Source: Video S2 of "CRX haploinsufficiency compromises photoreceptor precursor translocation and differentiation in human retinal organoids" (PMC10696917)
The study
The authors grow retinal organoids from human embryonic stem cells (H9) and ask what losing one copy of CRX, a photoreceptor transcription factor gene, does to retinal development. They compare organoids with one working CRX allele with control organoids keeping both.

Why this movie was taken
It is the control (CRX+/+), at day 60 of differentiation; a companion movie shows the one-allele organoids. tdTomato (red) is co-expressed from the CRX locus through a P2A sequence, so red marks CRX-expressing cells, taken as postmitotic photoreceptor precursors. Single panel: part of one live organoid held in Matrigel under a coverslip, confocal, 10x objective, maximum projection of 30 µm depth. The paper treats the organoid's outer edge as the apical side and the inner side as basal. White arrows were added by the authors. The printed clock runs from 0 to about 27.9 h (156 frames, about 10.8 min apart if evenly spaced). No scale bar.

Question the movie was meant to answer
Do CRX-expressing cells in control organoids change position over about a day, and if so, how and in which direction?

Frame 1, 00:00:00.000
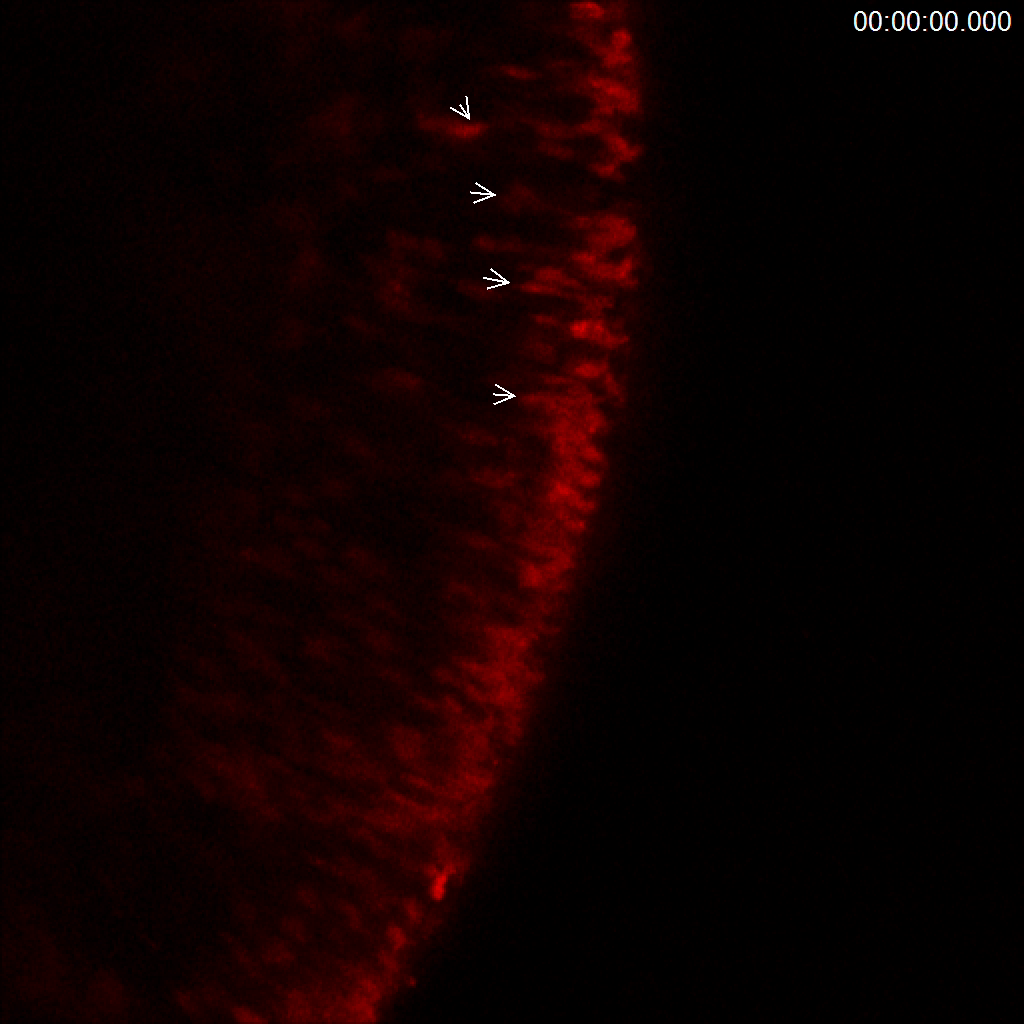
This is a day-60 retinal organoid wall, a pseudostratified neuroepithelium in which progenitors normally stretch from the apical outer edge toward the basal interior and divide at the apical surface. Daughters that leave the cell cycle and commit to the photoreceptor lineage switch on CRX. tdTomato, made from the same transcript and separated by P2A, reports that step, though it is probably long-lived and so records past as well as current expression. Progenitors and other neurons are unlabelled and presumably occupy the dark gaps.

CRX-expressing precursors are already concentrated in a nearly continuous band along the apical edge, the future photoreceptor layer. Others lie scattered more basally, many of them slender and aligned radially, as expected of cells still holding apical or basal processes. Their weaker signal may mean recent CRX onset, or simply scattering and poorer focus. The authors' four arrows pick out cells on the basal side of the band, one bright and clearly separate from it.

In newborn mouse retina, rods that have already left the cell cycle stay anchored by an apical process while their nuclei run quickly apically and drift back basally more slowly [PMC8356022]. The movie tests whether these human cells also move. One frame cannot show whether the deeper cells are heading outward, heading inward or staying put.

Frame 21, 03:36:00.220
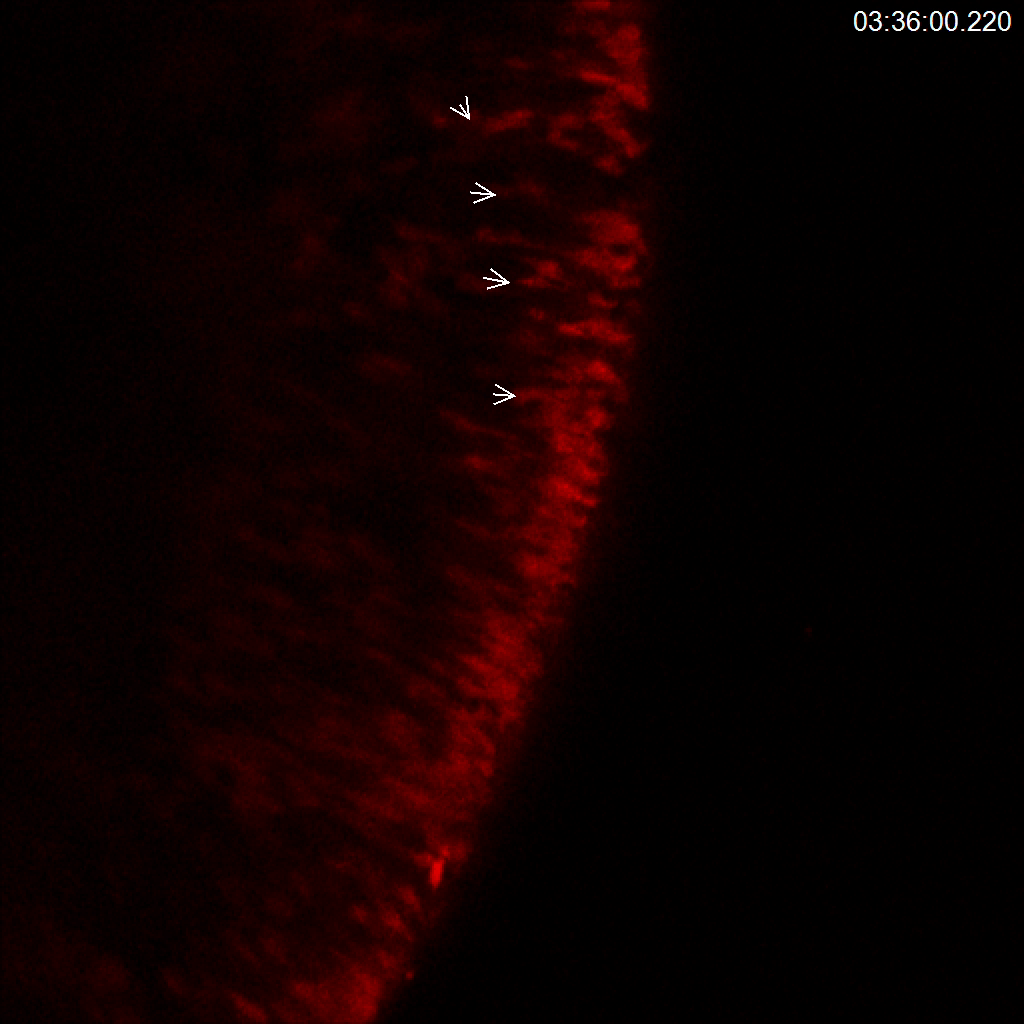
One CRX-expressing precursor is now moving apically. The isolated cell at the uppermost arrow stays nearly in place for the first hour or two, then advances toward the outer edge, covering roughly a quarter of its original distance to that edge. The tissue edge shifts outward only slightly, so drift cannot explain most of this movement. The cell lengthens along the radial axis as it goes, and a faint signal remains basal to it, possibly a trailing process. This fits somal translocation, in which the cell body slides along its own radial process. Microtubule motors or actomyosin could drive it, but neither is visible here.

The cells at the other three arrows show little clear net displacement; the third looks reshaped, though overlap in the projection could cause that. The apical band persists with local rearrangements, so motility so far looks cell-by-cell and intermittent. One cell cannot establish a population-wide direction, and a later return remains possible.

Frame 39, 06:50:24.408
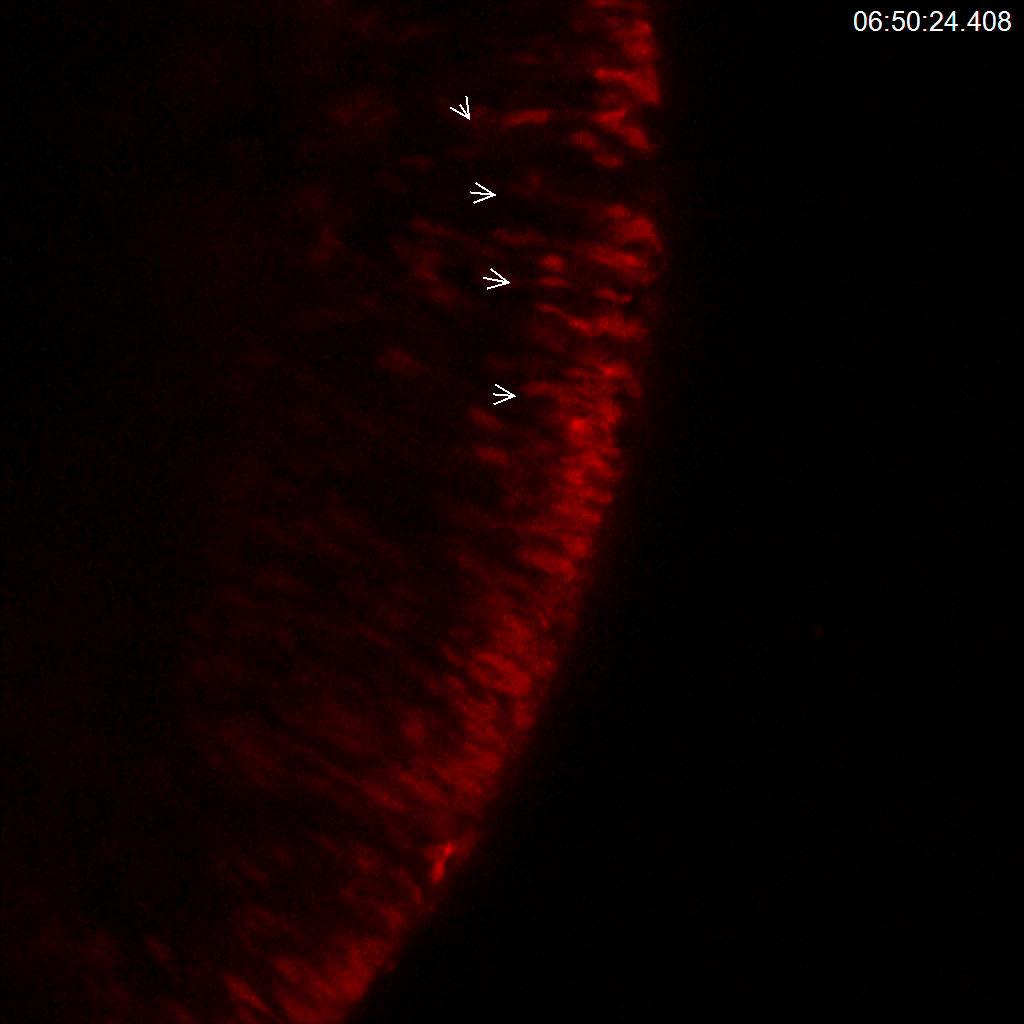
The marked precursors have largely paused: over these three hours they mostly keep their depth within the wall. The uppermost cell sits farther outward, but the apical edge, many deeper cells and a speck outside the organoid shift by a similar amount, so most of that is sample drift. Relative to the edge it gained only a little, far less than its earlier advance. It remains slender and radially aligned, consistent with a soma still held on a process and moving in bursts, though a pause could also mean crowding ahead of it.

At the third arrow, the reshaped signal resolves into two neighbouring bodies that come no closer to the edge. Because CRX marks postmitotic cells, two overlapping precursors separating in the projection is likelier than a division. Just beyond them, a precursor in the apical band shows a thin, wavy basal extension, which could be a track for somal movement. No marked cell clearly returns basally, and the deeper scattered population shows no collective apical shift.

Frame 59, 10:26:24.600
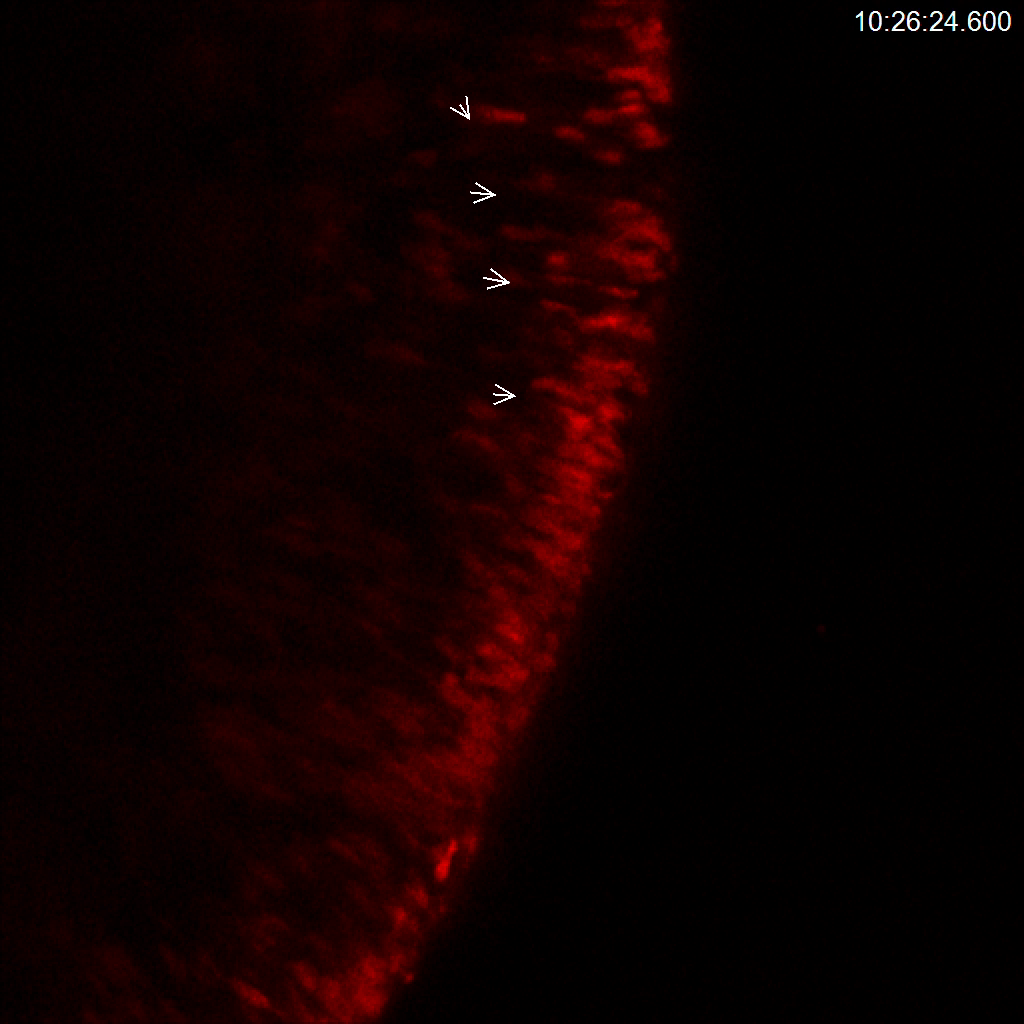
The uppermost marked precursor has reversed and is moving basally, so the outward advance seen earlier was not a final delivery to the photoreceptor layer. Its soma slides inward mainly over the first two hours or so, then nearly stops. The apical edge beside it shifts slightly outward, so its distance from that edge grows by about a quarter, undoing much of the earlier advance. Neighbouring cells do not follow, which argues against sample drift. The cell stays slender and radial throughout, consistent with a soma shuttling along a retained process. Active transport is plausible, but crowding by neighbours could also push it inward.

At the third arrow, one of the two bodies gives way to a thin radial strand reaching toward the band, while the other holds its depth. This could be a process exposed as the soma shifted or left the imaged depth. The remaining marked cells show little net movement. Motility so far looks bidirectional and cell-by-cell, with no collective apical migration.

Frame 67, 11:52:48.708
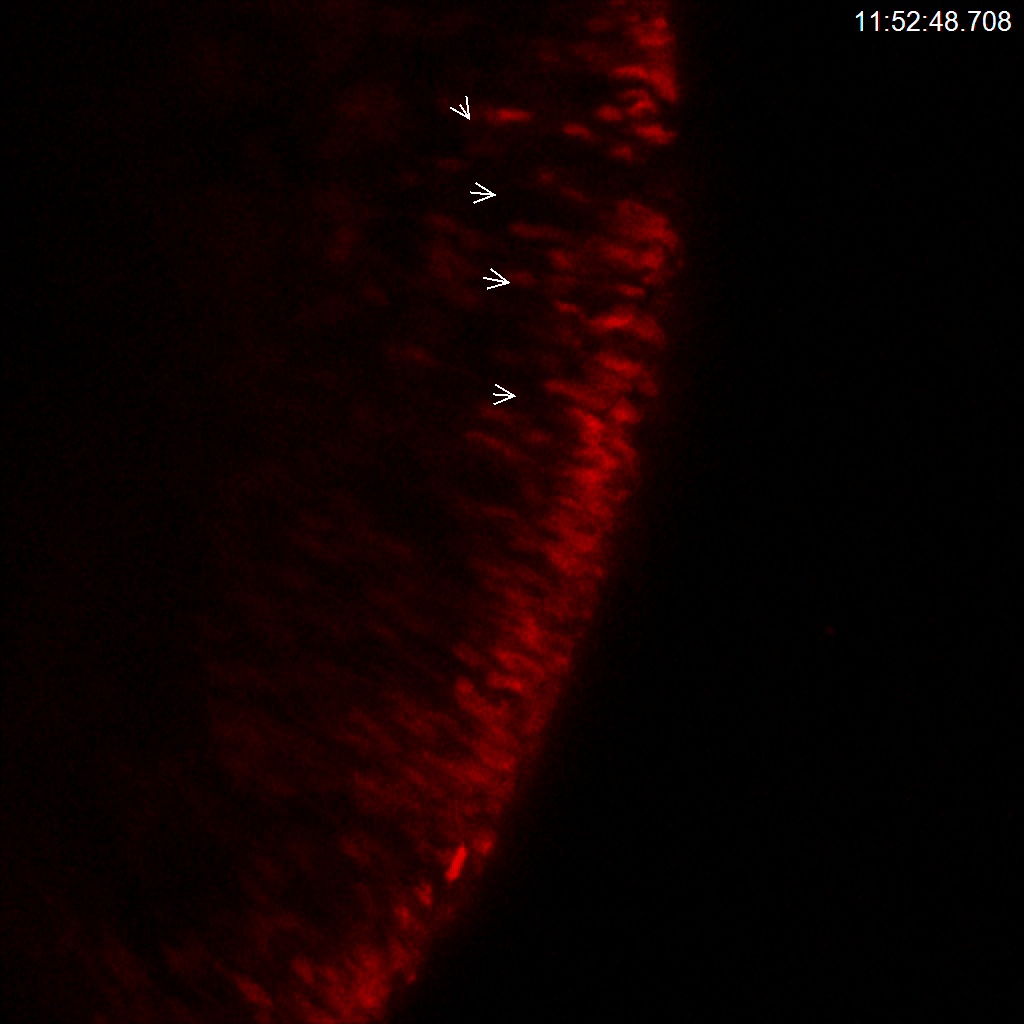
The marked precursors are in another pause, with their somata holding depth relative to the apical edge for almost an hour and a half. The organoid wall shifts outward as a whole, and the speck outside it moves in nearly the same way, so the apparent outward displacement of most cells is sample drift rather than migration. The uppermost precursor keeps almost the same distance from the edge. Its basal return has therefore stalled rather than continued or reversed, and it remains slender and radial, as if still held on a process.

The processes are less quiet than the somata. At the second arrow, a thin CRX-reporter strand appears on the apical side of the faint soma by about 11 h and points into the band, as a retained apical process would, although a neighbour crossing in the projection could look the same. At the third arrow, the strand becomes fainter and less continuous while a dim body basal to it becomes clearer in place. The strand may have thinned, or cytoplasm and soma may have shifted along it out of the imaged depth.

Within the apical band, precursors change shape slightly but keep their neighbours, and deeper CRX-expressing cells show no collective movement. Long pauses between short excursions would fit intermittent somal translocation better than steady delivery to the apical layer.

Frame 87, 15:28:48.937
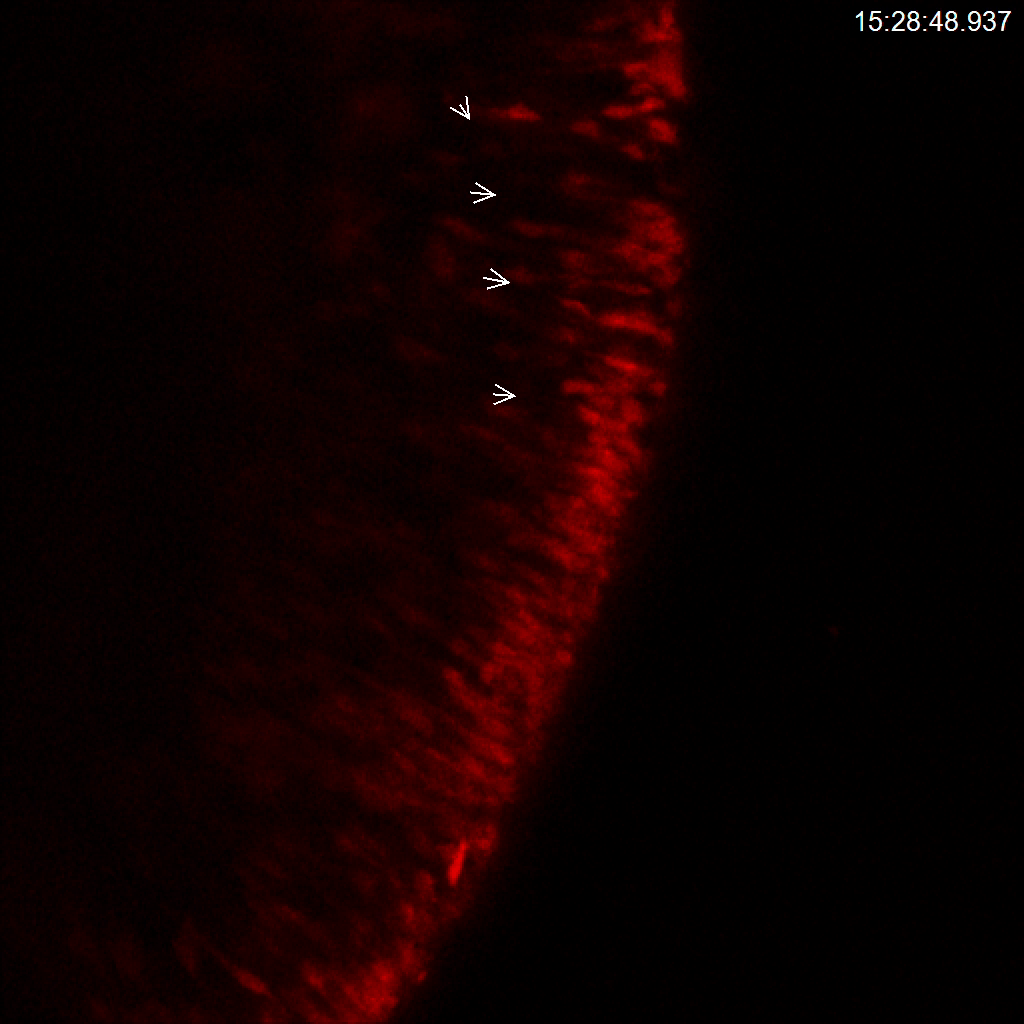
The marked precursors are no longer all idling. At the second arrow, the faint CRX-expressing cell gathers into a compact body nearer the apical band, mostly in about an hour from 14:15. It gains close to a fifth of its distance to the edge, far more than the outward shift of the neighbouring edge, and it arrives where its thin apical strand had lain. A soma sliding apically along that strand would look like this, but a dim cell in a projection could also be confused with its neighbour. At the fourth arrow, the basal end of the precursor also draws toward the band, by a smaller margin that could be a shortening process rather than a moving soma.

The uppermost precursor moves with the edge and so keeps its depth. Its body becomes a thicker spindle with a thin basal tail, as if the soma were sliding or reshaping within a retained process. At the third arrow, the faint radial signal persists without a clear advance.

Lower in the wall, band cells reshape and shift locally while the band stays in place. The deeper population still does not move outward together, which supports individually timed motility.

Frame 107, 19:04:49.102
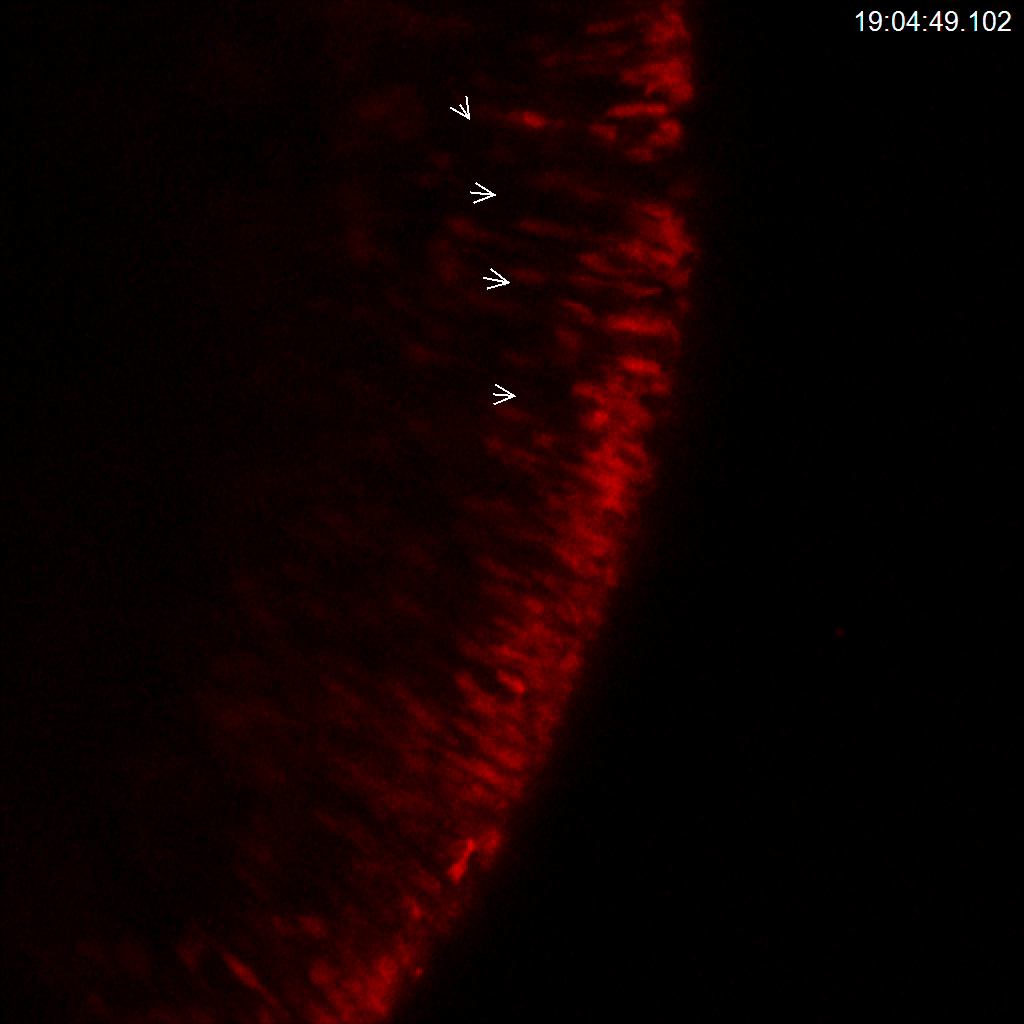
The uppermost CRX-expressing precursor makes a second, smaller apical run and falls back within this interval. It gains about a tenth of its distance to the edge by 18:00, then gives up roughly two thirds of that gain in the next hour. Its basal and apical ends shift together, which favours a displaced soma over stretching alone, although the cell tilts and dims on the way. It then rests as a smaller soma with a thin basal tail, consistent with a cell body held on a process.

The next precursor apical to it, at the basal border of the band, starts its own apical move later and covers about a sixth of its depth by 19:04, while the uppermost cell is already retreating. Neighbours moving in opposite directions cannot both be explained by sample drift, so each cell seems to keep its own schedule.

At the second arrow, the compact body separates into two faint radial strands. This weakens the apical advance suggested earlier, which may have been reshaping or a change in projection overlap. The third and fourth precursors make no clear advance.

Lower in the wall, a precursor near the basal border of the band becomes a distinct, brighter body, with a dark gap separating it from a more basal neighbour. An unlabelled cell could lie between them, though a focus change is possible. The band persists, and the deeper population shows no collective outward movement.

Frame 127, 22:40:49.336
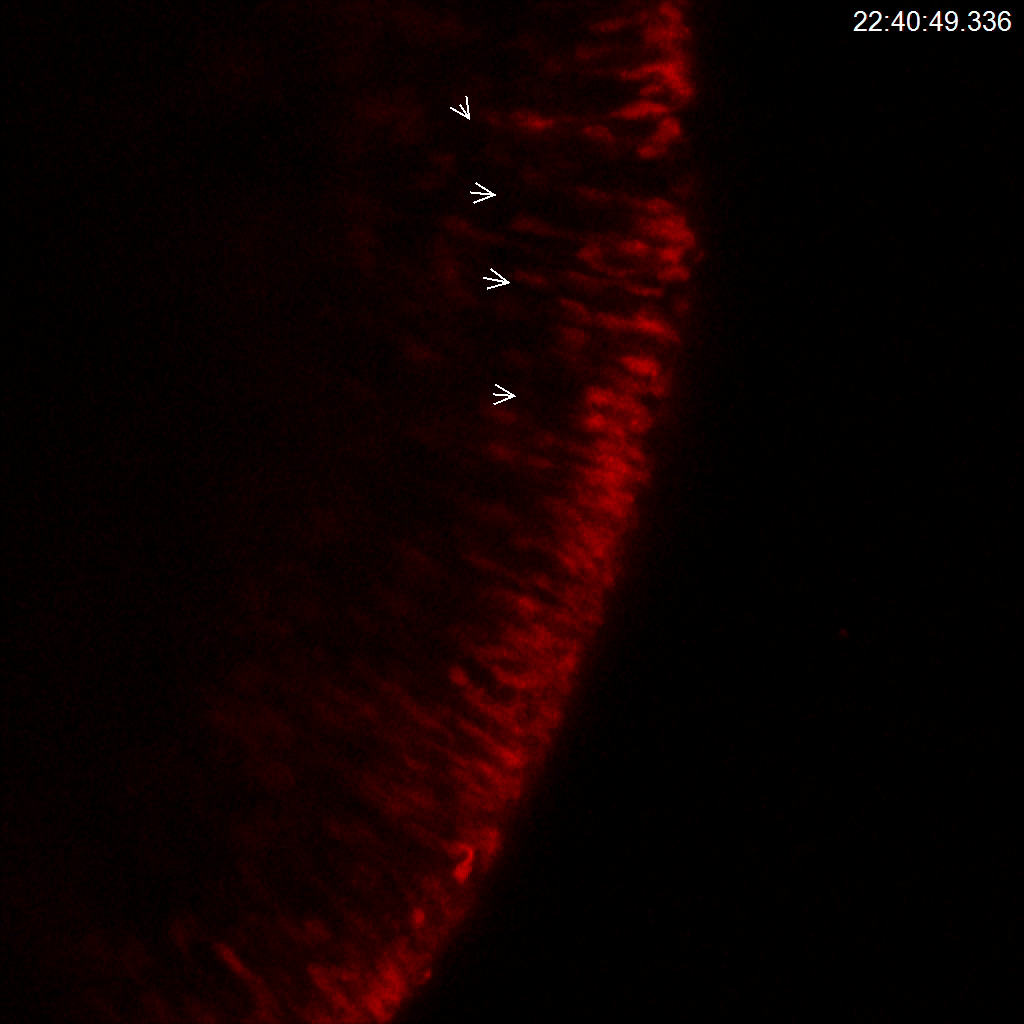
The uppermost CRX-expressing precursor again shuttles apically and back. After settling slightly deeper until about 20:10, it gains nearly a tenth of its distance to the edge by 22:00, then slips inward once more, with little net change. Its compact soma spreads into a longer, dimmer spindle as it moves, so some of the shift may be reshaping. A thin strand now runs apically toward the band. If it belongs to this cell rather than an overlapping neighbour, it supports the idea that the soma slides along a retained process.

The next precursor toward the band completes its apical move by about 19:40 and then retreats basally, so bidirectional movement is not confined to one cell. At the second and third arrows, radial strands grow somewhat clearer but no soma clearly advances; the fourth precursor remains dim.

Lower in the wall, the distinct precursor at the band's basal border fades roughly in place, while its more basal neighbour rounds up and the dark gap persists. A lasting gap fits an unlabelled cell lodged there, though active pushing is not shown. Nearer the apical edge, a bright rod-like precursor bends into a hook, perhaps around an unlabelled neighbour. The band holds, and deeper cells still do not migrate together.

